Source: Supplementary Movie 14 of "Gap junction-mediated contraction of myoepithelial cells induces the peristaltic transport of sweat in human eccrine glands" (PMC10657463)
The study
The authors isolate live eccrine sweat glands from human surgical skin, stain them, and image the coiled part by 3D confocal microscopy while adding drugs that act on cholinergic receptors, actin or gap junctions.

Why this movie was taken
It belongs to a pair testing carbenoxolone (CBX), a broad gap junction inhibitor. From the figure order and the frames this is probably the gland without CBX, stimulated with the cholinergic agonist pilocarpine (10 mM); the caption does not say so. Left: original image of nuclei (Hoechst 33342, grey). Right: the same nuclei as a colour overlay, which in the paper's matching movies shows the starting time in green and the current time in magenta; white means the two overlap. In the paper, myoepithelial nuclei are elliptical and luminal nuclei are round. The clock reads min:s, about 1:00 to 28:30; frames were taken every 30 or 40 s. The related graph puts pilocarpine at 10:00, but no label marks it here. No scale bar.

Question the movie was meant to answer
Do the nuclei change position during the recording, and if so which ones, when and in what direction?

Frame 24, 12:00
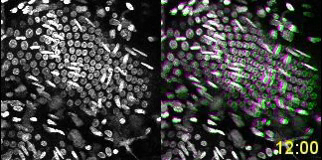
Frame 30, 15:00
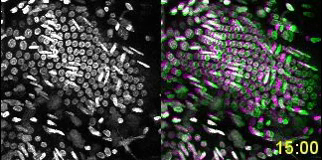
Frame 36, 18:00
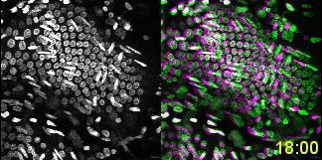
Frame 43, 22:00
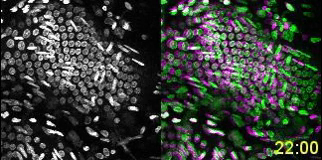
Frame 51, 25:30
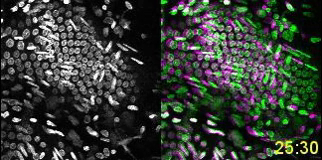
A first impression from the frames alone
Luminal nuclei crowd within rows without clearly spreading between rows, so secretory cell shrinkage could contribute to the shortening. By the last third of the movie, round luminal nuclei almost touch within rows running roughly along the segment. By eye, row spacing does not visibly widen. If a sheet is compressed along one axis and does not spread along the other, its cells must grow taller, lose volume or tilt. Cholinergic stimulation is known to make eccrine clear cells lose salt and water and shrink. Shrinkage would draw luminal nuclei together from within and could help explain why they run ahead of the myoepithelial rods. The paper's framing is contraction. That shrinkage contributes here is a guess, and the creep before 10:00 needs another cause.

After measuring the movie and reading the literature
Sweat gland lining packs lengthwise, barely widening
In one stimulated human sweat gland, lining-cell nuclei moved about 13% closer in one direction and only about 3% apart in the other, but the muscle-like cells outside shortened nearly as much, and whether the lining cells lost volume or simply grew taller cannot be told from this movie.

What decides between squeezing and shrinkage, namely cell height, cell volume and secretion, is not visible in this movie. The crowding itself is. I tracked luminal nuclei through 38 unique frames and measured stretch of the sheet, which ignores bulk drift. Among 18 central nuclei, axial spacing falls to 0.869, transverse spacing rises to 1.034 and area falls to 0.899 (95% 0.879-0.922), after a 2-3% creep before 10 minutes. Area falls in 4 of 4 duct regions; transverse spreading is clear in only the central one, and about 3% there. The reader was nearly right: 15% would be needed to keep area constant. This is one gland.

The change looks biological. Movie 6, also pilocarpine, loses area in 19 of 20 overlapping windows, though it is heavily saturated. Whole-field area stays near 1 in 3 of 3 inhibitor movies: 0.995 with carbenoxolone, 0.991 with atropine, 0.996 with cytochalasin D. Local losses remain there, down to 0.914 and 0.936. The carbenoxolone movie seems to be the same gland, order unknown, so it may not be independent.

Shrinkage is not shown. The myoepithelial rods shorten along nearly the same axis, to 0.897-0.931, against 0.885-0.894 for luminal nuclei. Loss in this gland is on one axis, where shrinkage alone should act on both. Volume conservation needs only an 11% taller cell, 1-2 um for an assumed 10-20 um height, at or below the 2-um z-step.

Several measurements point the other way. Luminal area loss exceeds rod loss in 3 of 3 estimates, by 1-4 points, significantly in the subpixel one. In Movie 6, 5 of 20 windows shrink on both axes, which either duct narrowing or shrinkage would give. Nuclear narrowing along the axis, about 5%, is near 2 sd and not significant in the central 18. Cytochalasin D blocks shortening, but secretion was not monitored and the drug also reaches luminal cells.

The best account, at about 0.7, is mainly lengthwise contraction of the wall with luminal cells squeezed inward. It fits the paper's duct shortening, smaller curvature radius and lumenward nuclei (Fig. 6), its 'not only shortening but also narrowing', and the lengthwise myoepithelial cells of PMC5479532. Tilt is unlikely centrally, where brightness is stable, but the right end fades.

Fig. 8 shows this gland and plots displacement only. What is new is the two-axis measurement; secretory shrinkage stays open as a minor contributor.

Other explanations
1. Luminal secretory shrinkage contributes measurably (about 0.15 to 0.2). For: area falls about 10%; luminal loss exceeds rod loss by 1-4 points in 3 of 3 estimates; biaxial loss in 5 of 20 Movie 6 windows, though narrowing of the duct by contraction predicts that too. Against: in the main movie loss is on one axis in 4 of 4 regions; rods outside shorten nearly as much; cytochalasin D leaves the field at 0.996, but whether secretion persisted is unknown. Needed tests that cannot be run here: height in 3D stacks, volume dye, bumetanide, myosin inhibitor with secretion monitored.
2. Projection or tilt (about 0.08 as main cause). Needs about 30 degrees and about 25 um of depth over 50 um (inference). Central brightness is stable and the paper's depth shifts are about 3 um. A projection could hide tilt, so not excluded; fading at the right end is a real depth or edge effect.
3. Tracking artefact, duplicate frames, drift or bleaching (<0.03). Affine stretch ignores drift; the same tracker gives whole-field 0.995 in CBX; duplicates removed.
4. Layer offset: the 0.57-px rod lag may be parallax or shear between radii, not luminal cells pulling ahead.

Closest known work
PMC10657463 (source, opened) is nearest: same gland, same contraction; reports shortening, narrowing and displacement. Left as new: only the two-axis spacing and sheet-area numbers, from one gland. PMC5479532 (opened, passages): myoepithelial cells lie lengthwise on human sweat tubules; static anatomy, same expected axis, no dynamics. PMC9762774 (abstract only): stimulated myoepithelial contraction in airway glands; no luminal packing. PMC6713442 (abstract only): pilocarpine-driven salivary fluid; no cell shape. PMC4496573 (abstract only): K-Cl cotransport and cell volume; not sweat gland. Eccrine clear-cell shrinkage on cholinergic stimulation is recalled, not tested: searches returned no open paper on it.

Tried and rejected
The first multi-movie run returned no output and was rerun. Point snapping on elongated rods was noisy, so patch correlation was added; its result, less favourable to equal shortening, is kept above. Nearest-neighbour spacing gave impossible values because detections dropped out; discarded. A single whole-field affine in the main movie mixes tissues (residual 2.9 px, area 0.929); regional fits used. Side finding: the CBX movie appears to show the same gland, shifted and by eye less packed. Warped correlation 0.81 against 0.57-0.62 for 4 of 4 flipped, rotated or shifted versions, but landmarks were hand-picked for the true orientation and recording order is unknown, so it may not be an independent control.

